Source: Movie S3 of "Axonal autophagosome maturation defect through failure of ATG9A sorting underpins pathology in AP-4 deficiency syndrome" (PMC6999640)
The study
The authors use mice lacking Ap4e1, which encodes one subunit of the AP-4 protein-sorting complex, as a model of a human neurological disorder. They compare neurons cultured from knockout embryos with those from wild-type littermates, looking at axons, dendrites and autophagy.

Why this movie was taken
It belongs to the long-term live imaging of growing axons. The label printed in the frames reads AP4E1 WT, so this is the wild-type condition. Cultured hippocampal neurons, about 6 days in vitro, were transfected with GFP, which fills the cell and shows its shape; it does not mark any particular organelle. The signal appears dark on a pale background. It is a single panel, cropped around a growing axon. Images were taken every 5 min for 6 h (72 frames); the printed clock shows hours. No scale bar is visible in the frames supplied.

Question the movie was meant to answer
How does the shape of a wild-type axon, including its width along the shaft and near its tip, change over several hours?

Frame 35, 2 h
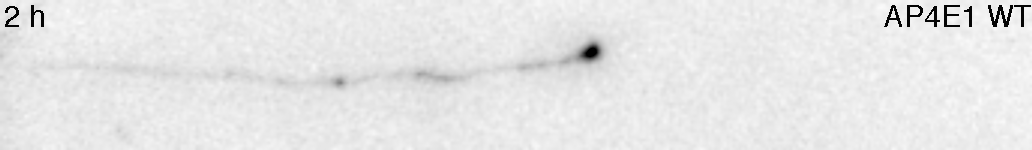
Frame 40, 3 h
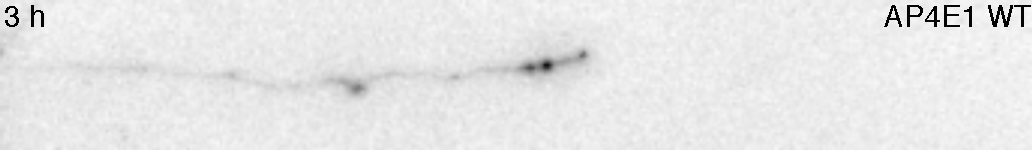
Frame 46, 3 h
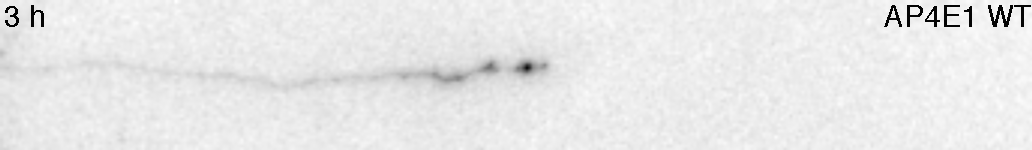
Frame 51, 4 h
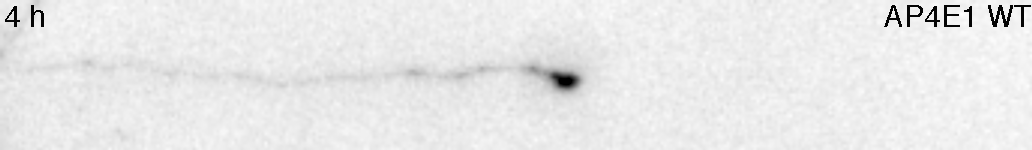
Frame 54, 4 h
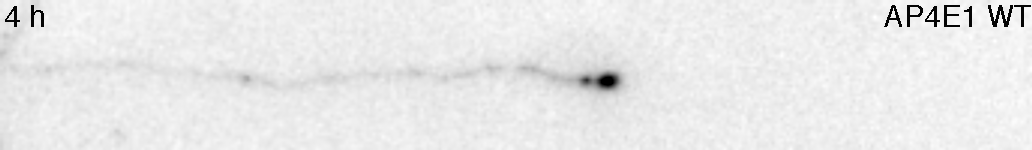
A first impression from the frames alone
The shaft pulse that preceded rebuilding of the cone may have come from the collapsed side bulge. Seen: in frame 41 there is a thickening ahead of the bulge site as well as the bulge itself, so two structures may be travelling. In frame 43 one is close behind the terminal bulb while the bulge region is still broadly thick. A second, spurred one is in mid-course in frame 45, farther forward in frame 46, and merges near the bulb in frames 47-49, after which a dense cone forms and growth resumes by frame 51. Inference: the second pulse may be the bulge's contents released toward the tip, so an aborted lateral protrusion would be recycled into the main cone. Actin waves are known in hippocampal neurites, but GFP does not identify actin. The 5 min sampling leaves the linkage between frames uncertain.

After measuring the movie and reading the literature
Travelling thickenings precede regrowth of an axon tip
In one normal mouse axon, two thickenings travelled along the shaft to a shrinking tip, which regrew after the second; that second one is more likely an ordinary growth-cone-like wave than the emptied contents of a side bulge.

The decisive test, labelling the bulge and following it, cannot be run on this movie, and no actin marker is present. Everything below concerns one axon and two pulses.

The events described are real. A side bulge appears at x=356 in frame 40. One thickening then moves 429, 461, 512 px over frames 41-43; a second, spurred one sits at 427 px in frame 45, is split in 46, at 500 px in 47, and fuses with the bulb by 48-49. Tipward motion in frames 40-47 beats shuffled frames (p=0.02), while quiet frames give none. Both pulses reached the bulb. The tip, retracting since frame 36-37, turned only after the second.

The proposed source of the second pulse is not supported. In frame 40 nothing lies ahead of the bulge, so the first pulse most plausibly left the bulge region, and the tip kept retracting after it arrived. Thickening did linger at the bulge site to frame 44, so some contribution to pulse 2 is possible. But as pulse 2 condensed, between frames 44 and 45, the bulge region lost 4k, within ordinary fluctuation, while the region beyond lost 26k. Pulse 2 also held more signal than the bulge (38k, then 57k, against 29k). Bulb signal fluctuates enough that the budget is suggestive only.

A proximal start, the first reader's refutation, was not seen.

Growth-cone-like waves are the better reading, by resemblance: published waves flare sideways, draw the cone back, merge with it and enlarge it (PMC5741660), and they widen the shaft in a soluble filler (PMC4805541). Several measurements weaken this. Speeds are 0.8-1.15 µm/min against 2-3. Retraction began before either tracked pulse. One of two arrivals was not followed by regrowth. Thickenings in frames 31-40 showed no significant forward motion, and a side bulge at frame 32 was followed by four frames of continued advance.

Nothing clearly repeats in the four other GFP movies opened; only S4 could have shown it. The source paper shows this axon hourly and reports brief WT swellings; I found no mention of travelling pulses or of retraction and regrowth.

What remains is a probable example of a known behaviour in a DIV-6 axon. An actin marker at 20-30 s intervals, with photoconversion of a bulge, would settle it.

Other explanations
1. First reader: pulse 2 is bulge contents released to the tip (about 12%). Deciding test, photoconversion, cannot be run here. For: remnant in frame 41 and diffuse thickening at 320-440 in frames 43-44 at the bulge site; no proximal start seen, so the stated refutation did not occur. Against: frame 40 has nothing ahead of the bulge (1k over 380-470), so pulse 1 most plausibly left the bulge region. From frame 44 to 45 the 250-400 region lost only 4k (quiet SD 3.4k), 400-480 gained 22k, beyond 480 lost 26k (fixed band -4, +32, -43k). Pulse 2 (38k, then 57k) exceeds the bulge (29k).
2. Pulse 1 came from the bulge and pulse 2 arose separately: compatible with the best explanation; bulge to pulse 1 about 60%.
3. Pulse 2 is cytoplasm pushed back from the retracting distal end (about 15%). For: the distal losses at 44 to 45 and 41 to 42 (-14k). Against: total signal beyond x=250 fluctuates with SD 15k, so the budget does not decide.
4. Independent local thickenings that only appear to move (about 10%). For: frames 31-40 negative. Against: p=0.02 in frames 40-47.
5. Focus, drift or splicing (under 5%).

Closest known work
Nearest opened: PMC5741660 (passages). Actin waves flare on one or both sides of the neurite, the cone retracts 15-20 µm toward the wave, merges, doubles in area, without net growth benefit. Same: order of events. Different: actin label, rat 1-2 DIV, 2-3 µm/min, origin at neurite base.
PMC4805541 (passages opened): waves raise volume in a soluble filler and growth spurts follow arrival. Same: filler-visible moving widening and regrowth. Different: DIV1, faster.
PMC6168249 (abstract opening only): actin blobs at about 1 µm/min stall where dendrites will branch. Different process.
Flynn et al. 2009 (not opened; title): growth-cone-like waves and neurite branching.
Left as new: only a possible example in a DIV-6 axon, slower, first visible far from any soma. I found no paper on a collapsed side bulge feeding the main cone.

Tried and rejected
- A trace limited to y 60-115 clipped the tip in frames 35-40; replaced by y 46-110 and a fixed band.
- Wave train from frame 32 onward: not supported by the motion test for frames 31-40. Although frames 31-47 together pass (p=0.02), frames 40-47 carry it.
- My earlier remark that thickenings before frame 40 lacked a side bulge: wrong, frame 32 has one. The tip kept advancing for four more frames (581 to 606).
- Proximal start: excess over x 200-300 in frames 41-45 was 5-8k with no compact peak; brief pulses could be missed.
- Mass matching cannot name the source, because bulb signal varies between frames.
- Other detections in frames 9-19 (x 177-192, 304) showed no forward motion.

